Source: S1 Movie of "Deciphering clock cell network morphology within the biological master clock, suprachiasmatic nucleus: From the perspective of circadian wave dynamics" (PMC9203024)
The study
The authors build many computer models of the cell-to-cell network in the suprachiasmatic nucleus (SCN), the brain's circadian clock, and compare their behaviour with recordings from real SCN tissue.

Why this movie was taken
It is part of the basic description of real SCN tissue. It shows three examples of cultured coronal mouse SCN slices expressing the bioluminescent clock reporter PER2::LUC, apparently untreated, reprocessed from data published earlier by another group. Signals from about 100-200 sites per nucleus were converted to circadian phase (peak to next peak = one full cycle) and interpolated onto a 10 µm grid, hence the blocky look. The three panels side by side appear to be one nucleus each. Grey level most likely codes circadian phase, so an abrupt black/white change may only be the cycle wrapping round; the caption does not give the grey scale. Anatomical orientation is not labelled. The clock is in days (0.02 to 3.04), about 30 min per frame. Scale bars 50 µm.

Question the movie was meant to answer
How is the circadian signal distributed across each nucleus, and how does that pattern change over time?

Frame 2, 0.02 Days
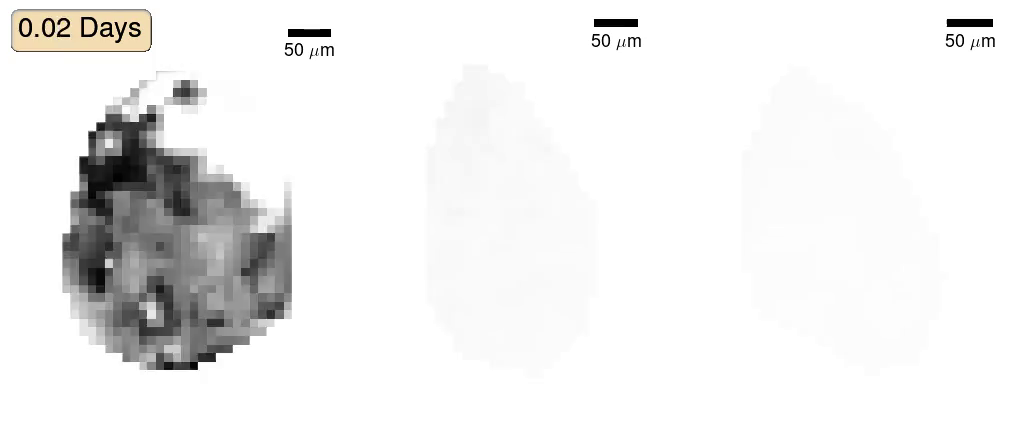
Each nucleus is a sheet of coupled clock neurons cut from the mouse SCN. From other work, CLOCK and BMAL1 drive the *Per* and *Cry* genes in each cell, and PER–CRY complexes accumulate and shut that drive off again, giving a loop of roughly 24 hours that PER2::LUC reports as light. Single-cell periods differ, so the neurons hold together by signalling, with VIP and AVP as synchronizers (PMC8081951) and GABA contributing. That coupling usually fixes regional phase offsets rather than perfect unison, so PER2 peaks sweep across the tissue as a wave. The recording asks how such offsets are arranged and whether they persist over three cycles without evident treatment.

All three nuclei are uniformly white at 0.00. Thirty minutes later only the first has broken up, into a dark cluster along one flank, a broad mid-grey interior and a near-white border, with small patches out of step. Clocks could not really spread over so much of a cycle in 30 min. With no earlier peak to count from, every site has probably been given the same starting phase and is run on toward its first recorded peak. The fast-changing first nucleus would then be close to its PER2 peak, and its mosaic would reflect small differences in peak time. The near-uniform pallor of the other two suggests only that their first peaks lie further off; it is not evidence of tight synchrony.

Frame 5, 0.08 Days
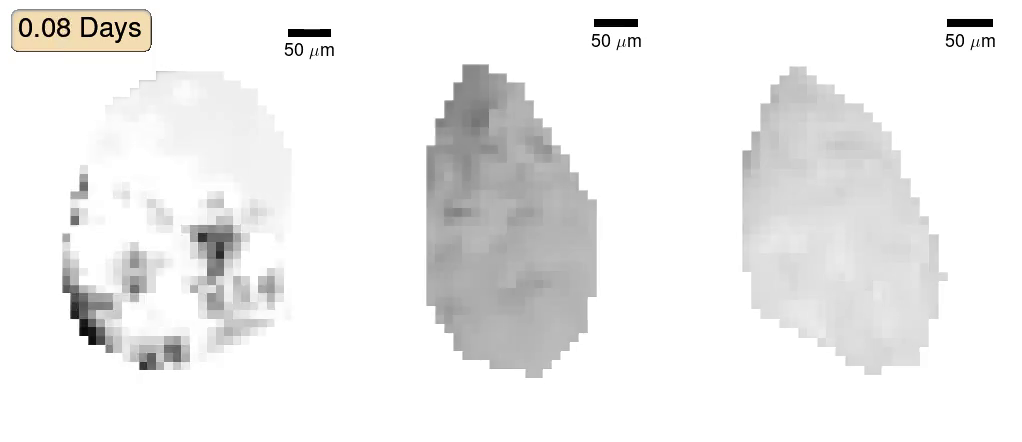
In the first nucleus, a staggered PER2 peak is probably passing through the tissue. Over about 1.5 h its interior darkens nearly to black, then most of it turns white, the shade that probably marks the peak because every site was also started there. The already-white pole leads, the adjoining dark flank follows, and the interior crosses in patches, leaving laggards in one central cluster and along the opposite margin. Phase-lagged coupling or regional period differences could produce this order; the patchiness also suggests local heterogeneity, or noise in the peak times.

The other two nuclei darken from their shared white start, the middle one faster. On a smooth cyclic grey scale they move as if whole cycles took about 10 h and 16 h. Circadian neurons would not run at such short and different periods, so these rates probably show only how long each nucleus waits for its first recorded peak. Cells at the middle nucleus's tapered pole are darker, so they are probably heading for an earlier peak. Until a site has passed a peak, its grey level cannot be converted into hours of real clock time.

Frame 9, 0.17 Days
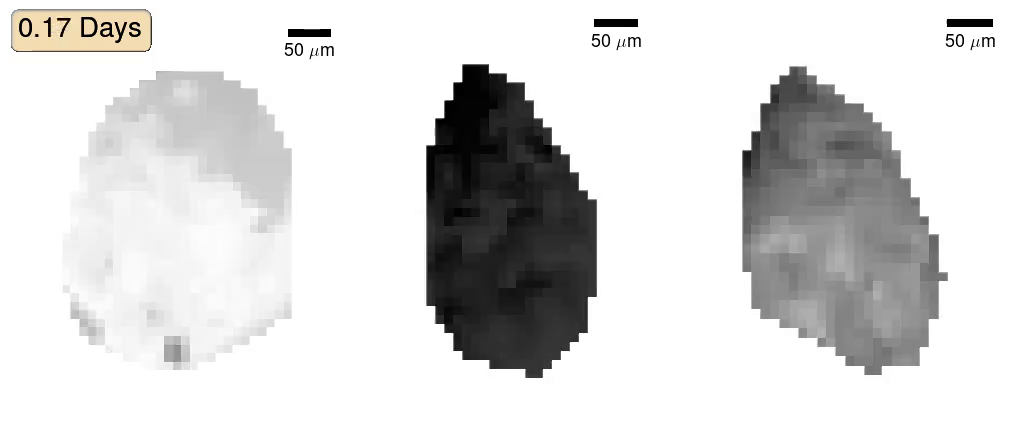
All three nuclei advance with their internal order largely preserved. In the first, the pole that was white earliest is now the first to grey, while the central laggards join the white majority and only small marginal patches still trail, lightening through grey over about 2 h. The leading domain is strikingly flat in shade, with a sharp edge. Its cells probably peaked before recording began and were all counted from the same starting moment, so this edge need not be a subregional boundary and their true lead is hidden.

The middle nucleus moves almost to black, its tapered pole still leading. The third follows, with its tapered pole and adjoining flank ahead of a patchy, lagging interior. Its growing contrast need not mean that neurons are desynchronising: sites started at one shade and run toward different first peaks will draw apart on the map as those peaks approach. What the contrast does show is the order in which the cells are about to peak, pole first and interior later, as expected if coupling holds local clocks at offsets.

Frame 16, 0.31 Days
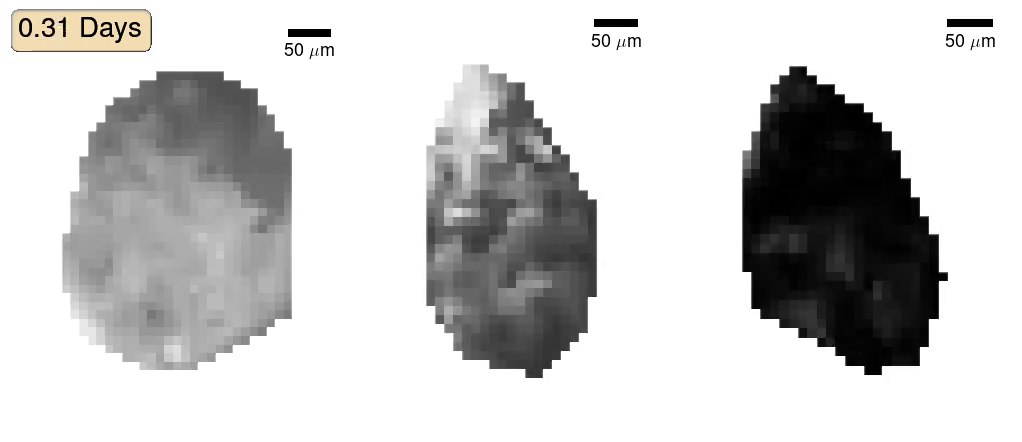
The middle nucleus passes its darkest shade as a sequence across the tissue, as expected of coupled clocks held at small offsets. The tapered pole and a few interior patches, the sites that darkened first, are also the first to lighten, and the pole is near white while most of the nucleus is still grey. The bulk reaches the pole's earlier grey level roughly 1.5 h later. Its mottling therefore looks like an order of peak times rather than new desynchrony.

The third nucleus arrives at black later. Its leading flank is just lightening while interior laggards have yet to darken fully. In the first, the advanced pole keeps its lead as the tissue greys, and the marginal laggards remain palest.

The middle nucleus's rapid lightening is not a fast part of the circadian cycle. It still belongs to the stretch between the shared white start and each site's first PER2 peak, in which a partial cycle is drawn as a whole one. The order is informative, but the speed is not. VIP coupling probably maintains this order, though these frames cannot test it.

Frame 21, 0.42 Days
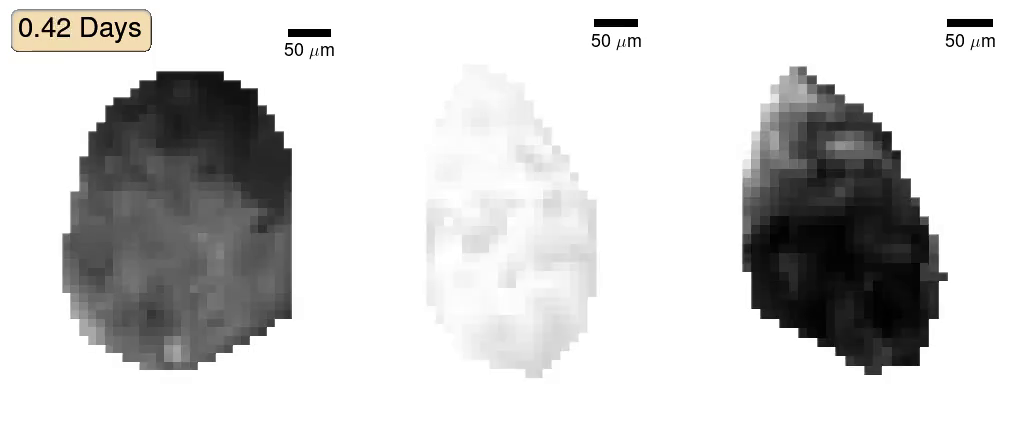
The middle nucleus carries its ordered advance through to near-white, probably its first PER2 peak in this recording. The bulk catches up with the tapered pole over about 2.5 h, and by then the pole is faintly greying again, so the first cells to lighten are also the first to move on. Small interior patches and part of the margin are slightly greyer; some are early sites already past the turn and others late sites still short of it. The shrinking contrast need not mean tighter synchrony, because offsets compress near the pale end of the scale.

In the third nucleus, the interior laggards finish darkening, then lightening spreads from the tapered pole and adjoining flank while the opposite half stays mostly black. This is the lead seen earlier, as stable coupling would maintain. The first nucleus, already past its first peak, darkens more slowly, its advanced pole nearly black and marginal laggards palest.

The middle nucleus has gone from pale to pale in about 10 h, too short for a circadian cycle. The likeliest reason is that the first white was an assigned starting value and only the second is a measured peak, so the interval tells when the cells peaked, not how fast their clocks run.

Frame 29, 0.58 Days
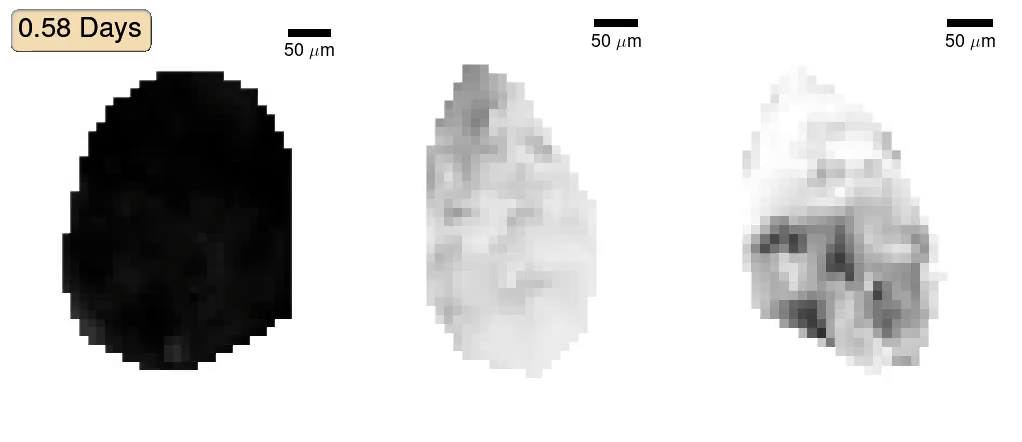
The regional order survives another turn of the cycle, as expected if coupling holds these local clocks at steady offsets. In the middle nucleus, cells at the tapered pole and adjoining flank leave near-white first, while the opposite end trails. The returning contrast supports the idea that its brief uniformity was scale compression, not tighter synchrony. Interior patches that lightened early before the turn are now darker than their neighbours, so they are local leaders at this peak.

The third nucleus lightens toward its first peak from its advanced pole, but several laggard clusters in its opposite half stay dark, roughly 2 h or more behind their surroundings. A spreading signal need not explain this; local clocks passing the same phase in sequence would suffice. Weaker coupling, longer intrinsic periods or noisy peak times could cause the lag.

The first nucleus slowly reaches near-black, advanced pole first, about 12 h after the bulk last turned white. That half cycle is about the length expected of a circadian clock, unlike the hurried turns before each nucleus's first peak, so its pace can now be trusted more.

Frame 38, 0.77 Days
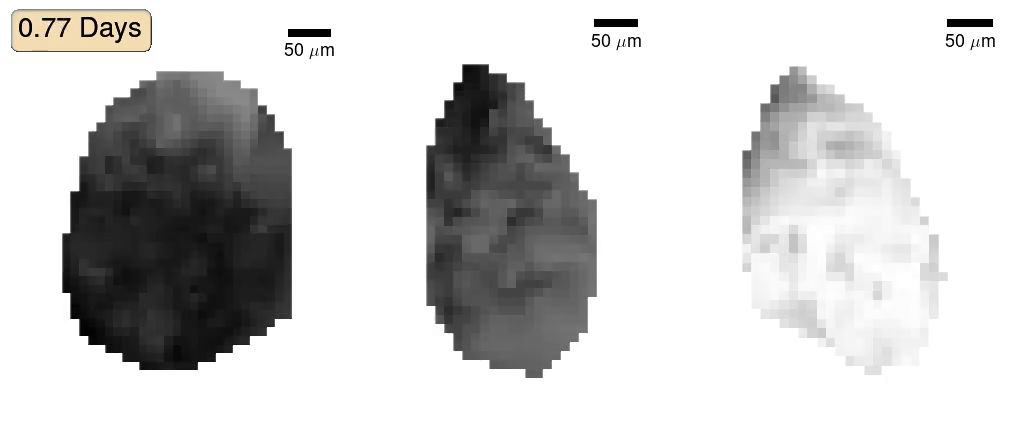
Each nucleus leaves or completes a turn of its cycle in the same regional order as before, as stable coupling would maintain. In the first, near-uniform black resolves again into the advanced pole and adjoining flank, which lighten first while the rest trails. That brief uniformity was probably not perfect synchrony.

The middle nucleus darkens smoothly over about 4.5 h, its tapered pole nearly black and the bulk roughly 2 h or more behind. Its interior leader patches stay darker than their neighbours throughout, marking either early-phase cells or errors in the peak times at those sites.

In the third, the laggard clusters fade in place to near-white as the tapered pole and flank already grey, putting the slowest sites at least 4 h behind that pole. Their steady lag through this turn cannot by itself exclude drift, because phase is drawn smoothly from one peak to the next; only the timing of the following peak can show whether they keep their place.

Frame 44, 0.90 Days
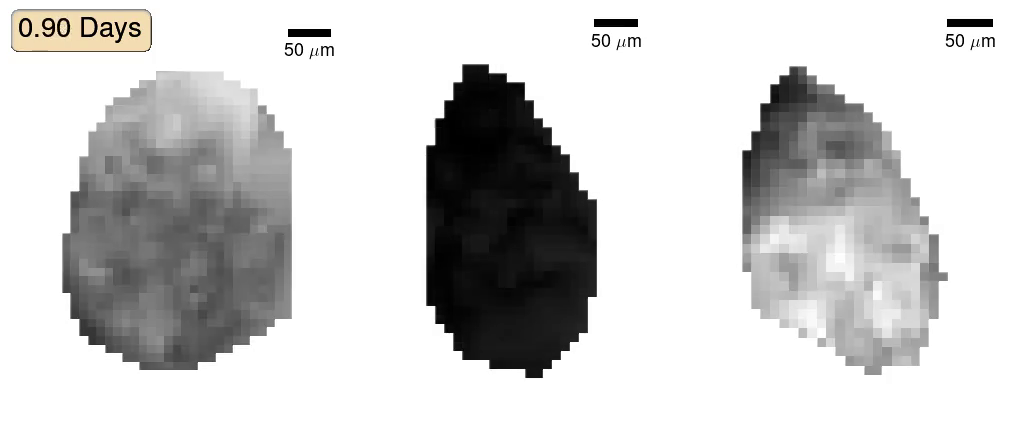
Cells in the third nucleus now pass their PER2 peak in a clear sequence. The tapered pole and adjoining flank become dark grey while the opposite half is only beginning to leave white. Several sites there that were grey among white neighbours 3 h ago, including the lower margin and a central cluster, are now the whitest among greying neighbours. This is how a late-peaking site should look on either side of its peak, but both views depend on the same single peak time, so a misjudged peak would look identical. A second late peak at the same place would be the real test.

The first nucleus lightens steadily, its bulk now roughly as grey as the advanced pole was 3 h ago. The pole keeps its lead, and small dark patches stay in place through this half cycle.

The middle nucleus converges on near-black, pole first, so its fading contrast probably reflects scale compression again. It took about 11 h to darken from near-white, as expected of half a circadian cycle. Its earlier 5 h lightening came before the first measured peak, where a partial cycle was stretched to look whole, so the asymmetry is not a property of the clock.

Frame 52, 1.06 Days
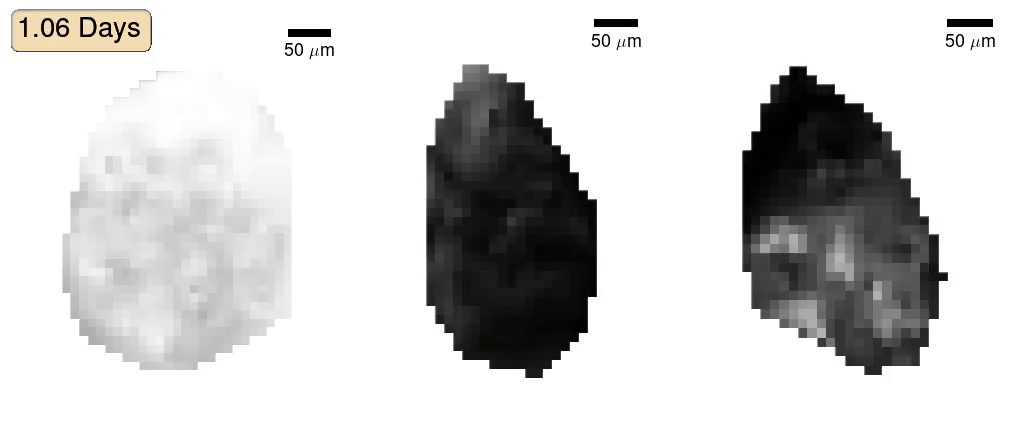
The first nucleus approaches its second PER2 peak, advanced pole first. About 4 h of steady lightening brings the pole to near-white, but the bulk is still short of that shade some 23 h after its own last white turn, with black about midway. Its clocks therefore probably run somewhat slower than 24 h. This half cycle took about half a day, which fits a smooth, roughly symmetric cyclic scale and shows that the abrupt changes at the start of the recording were not real clock speed.

In the middle nucleus, the tapered pole leaves black first, followed by the adjoining flank, while the opposite margin stays darkest. Faint interior streaks also lighten ahead of their neighbours, supporting the idea of local leaders.

The third nucleus darkens in step, its pole now black. Its laggard clusters darken too but stay palest, about 2–4 h behind neighbours, so they are cycling late rather than stalled, probably still entrained by coupling.

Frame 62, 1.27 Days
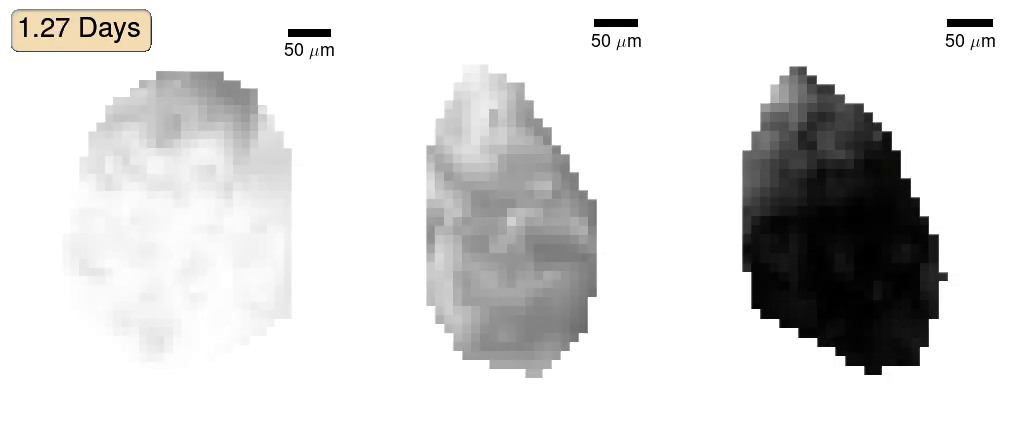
All three nuclei keep cycling with their regional phase order intact, as stable coupling would maintain. In the first, offsets compress at the white turn, then the advanced pole and adjoining flank grey while the bulk stays near-white, putting the pole at least 2 h ahead. A small site near the opposite pole, whiter than its neighbours 5 h ago, is now greyer than them, so it peaked early.

The middle nucleus lightens throughout, with its bulk about 2.5–3 h behind the tapered pole. The same flank strip and interior streaks lead, while one spot within the pole lags, so local phase can depart from the regional gradient. Its bulk is only mid-grey after 5 h, a normal circadian pace, unlike the stretched partial cycle before its first peak.

In the third, the laggard clusters finally darken as the tapered pole and flank lighten. Whether these delayed cells keep pace with the tissue cannot be judged from their previous dark turn, which fell before their first measured peak; their next peak must show it.

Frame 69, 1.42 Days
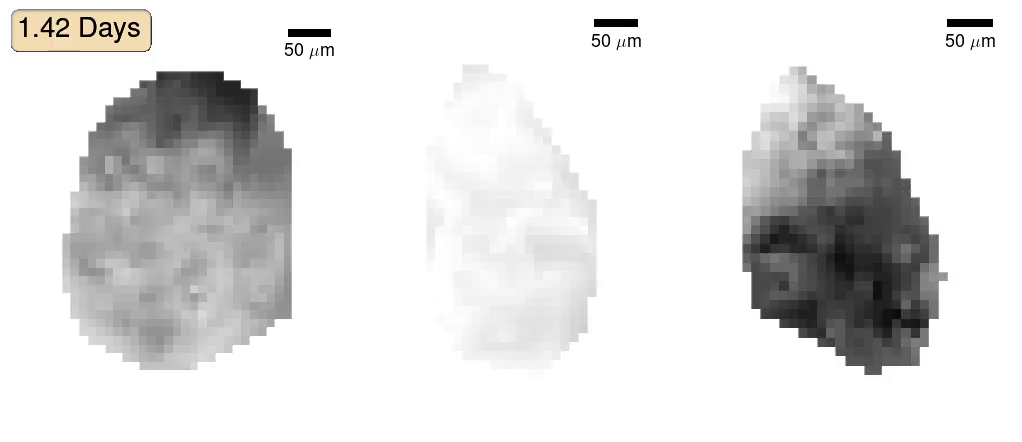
The clocks keep their staggered order, and the middle nucleus now gives a cleaner timing check. It lightens to near-white, with offsets compressed and the tapered tip and one flank already faintly greying. That closely repeats its state 24 h earlier, so its coupled cells have probably completed one circadian cycle, and its short first pale-to-pale interval was only the wait for the first measured peak.

In the first nucleus, the advanced pole darkens nearly to black while the bulk has yet to reach that pole's shade of 3.6 h ago. This extends the earlier lead of at least 2 h to roughly 4 h for the most advanced cells. The small leader near the opposite pole stays darker than its neighbours.

In the third, the pole nears white while dark sites remain amid lightening neighbours. A patch toward the medial flank and others in the centre were also late a day ago, but the darkest now lie at the lower lateral corner, so the pattern of delay is only partly repeated. The far lateral margin lightens before the centre, so phase does not simply grade from pole to pole; local cell properties or uneven coupling could contribute.

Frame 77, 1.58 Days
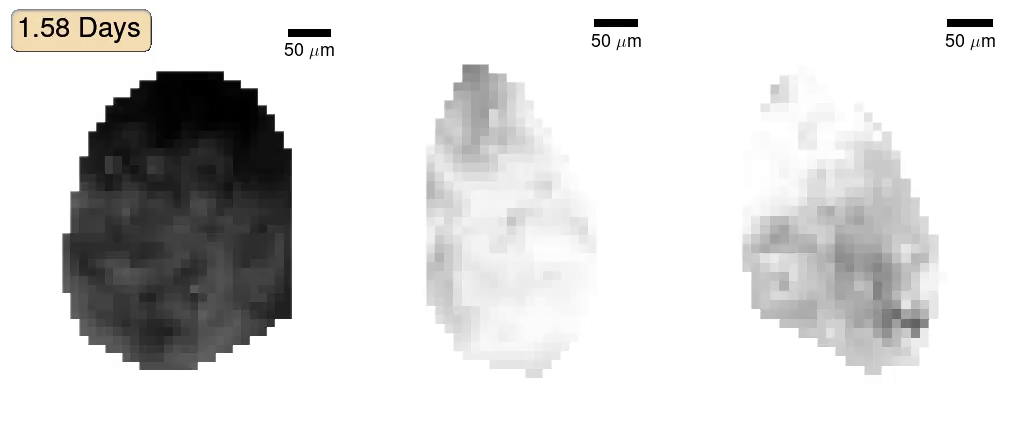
The middle and third nuclei reach a configuration broadly like the one they held 24 h earlier, whereas the first runs about 2 h later than a day ago, so its clocks probably have a period nearer 26 h. In the first, cells darken steadily over nearly 4 h. The advanced pole is now black, while much of the bulk is only approaching that pole's darkest shade at 1.42, which supports a lead of roughly 4 h for its earliest cells. The small leader near the opposite pole keeps its place.

The middle nucleus passes its white turn: the tapered pole greys first, then the flank strip and central streaks, while most of the opposite flank stays pale. In the third, a small site inside the near-white pole is already greying, probably a local leader. The darkest cells are now at the lower lateral corner, whereas the clusters that were darkest a day ago have nearly caught up with their neighbours. Regional order therefore recurs there more faithfully than the fine pattern.

The smooth advance within each cycle is imposed by peak-to-peak interpolation. The order that returns at successive peaks is the stronger evidence, consistent with stable coupling, though similar intrinsic periods could also preserve it this long.

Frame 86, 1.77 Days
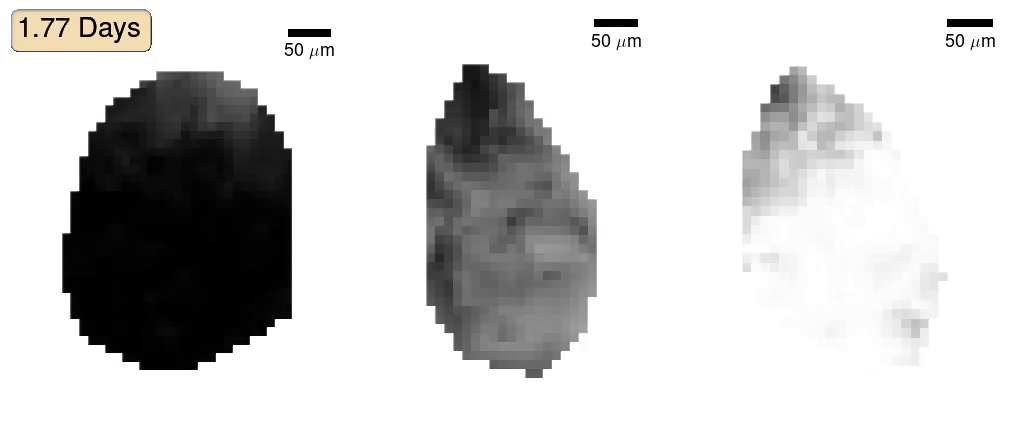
The clocks continue in their established regional order. The middle and third nuclei resemble their state 24 h earlier, at 0.77, while the first again runs about 2 h later and matches its own state of 26 h ago. In the first nucleus, the bulk reaches black and briefly hides its offsets. The advanced pole then lightens over the last 1.5 h or so, strongest toward the leading flank.

The middle nucleus darkens throughout. Its bulk now matches the tapered pole's shade of about 2.5 h ago, as before, and the flank strip and central streaks again lead, as they did at the previous peak.

In the third, the small site within the pole, already greying at 1.58, is now among the darkest, as expected of a local leader. The lower lateral laggard cluster is still fading toward white, so although both are grey they are moving in opposite directions. The cluster has yet to reach a turn that the site passed over 4.5 h ago, slightly extending the earlier bound. Coupling can hold such large offsets, but this untreated slice cannot separate it from closely matched periods.

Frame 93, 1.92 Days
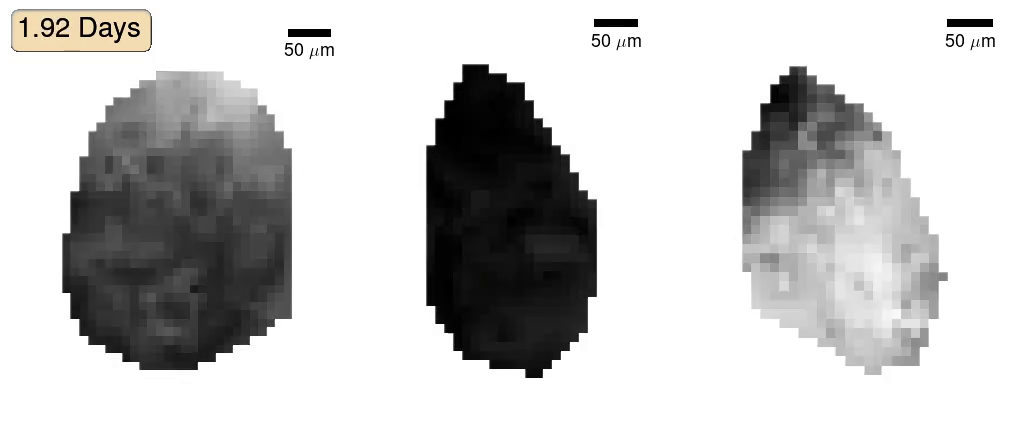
The regional phase order carries through another turn in all three nuclei. In the first, the advanced pole lightens to pale grey while the bulk only now approaches the shade that pole had about 3.6 h ago. This roughly 4 h lead is a delay between equal shades, so it is probably a real phase offset rather than a product of the grey scale. In rat SCN slices, PER2 phase waves start in the dorsomedial, AVP-rich shell and travel to the ventrolateral core (PMC3162606); the leading pole could be that shell, but orientation is unlabelled.

The middle nucleus converges on black, leaving one flank patch slightly paler, probably a small laggard.

In the third, the tapered pole is black and its flank dark grey. The lower lateral laggard site, grey among white neighbours at 1.77, now holds some of the whitest spots among greying ones, the two sides of one late peak. It was only slightly late at the previous peak, so its delay has not clearly recurred. The lateral margin greys before the centre, as at the previous peak, again showing that phase does not simply grade pole to pole.

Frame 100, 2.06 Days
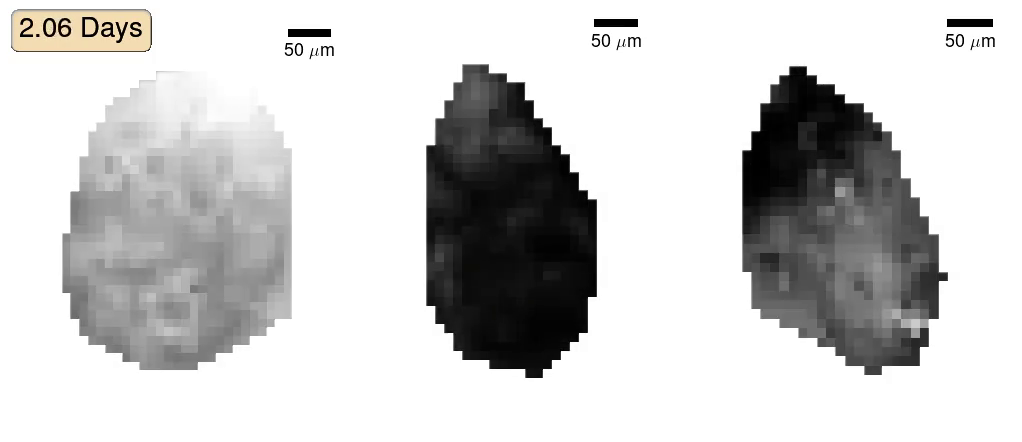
The clocks keep their regional order through a second full cycle. The middle nucleus closely repeats its configuration of 24 h earlier, at 1.06, and the third does so roughly. The first is about 2 h behind a day ago, again indicating a period near 26 h. Its advanced pole reaches near-white while the bulk lightens to about the shade that pole had 3.4 h ago, and its fine mosaic brightens in parallel.

In the middle nucleus, cells at the tapered pole leave black first, visibly by about 2.00, followed within about 1.5 h by the adjoining flank and faint interior streaks. The flank patch that was slightly paler at 1.92 is now among the blackest areas, as a late site should be.

The third darkens throughout, its pole and flank black. A few laggard sites at the lower lateral corner stay pale beside dark-grey neighbours, roughly 3 h behind, and one small central site is also conspicuously pale. Such abrupt steps suggest intrinsic cell differences or weak local coupling more than a smooth travelling signal, though errors at single recording sites remain possible.

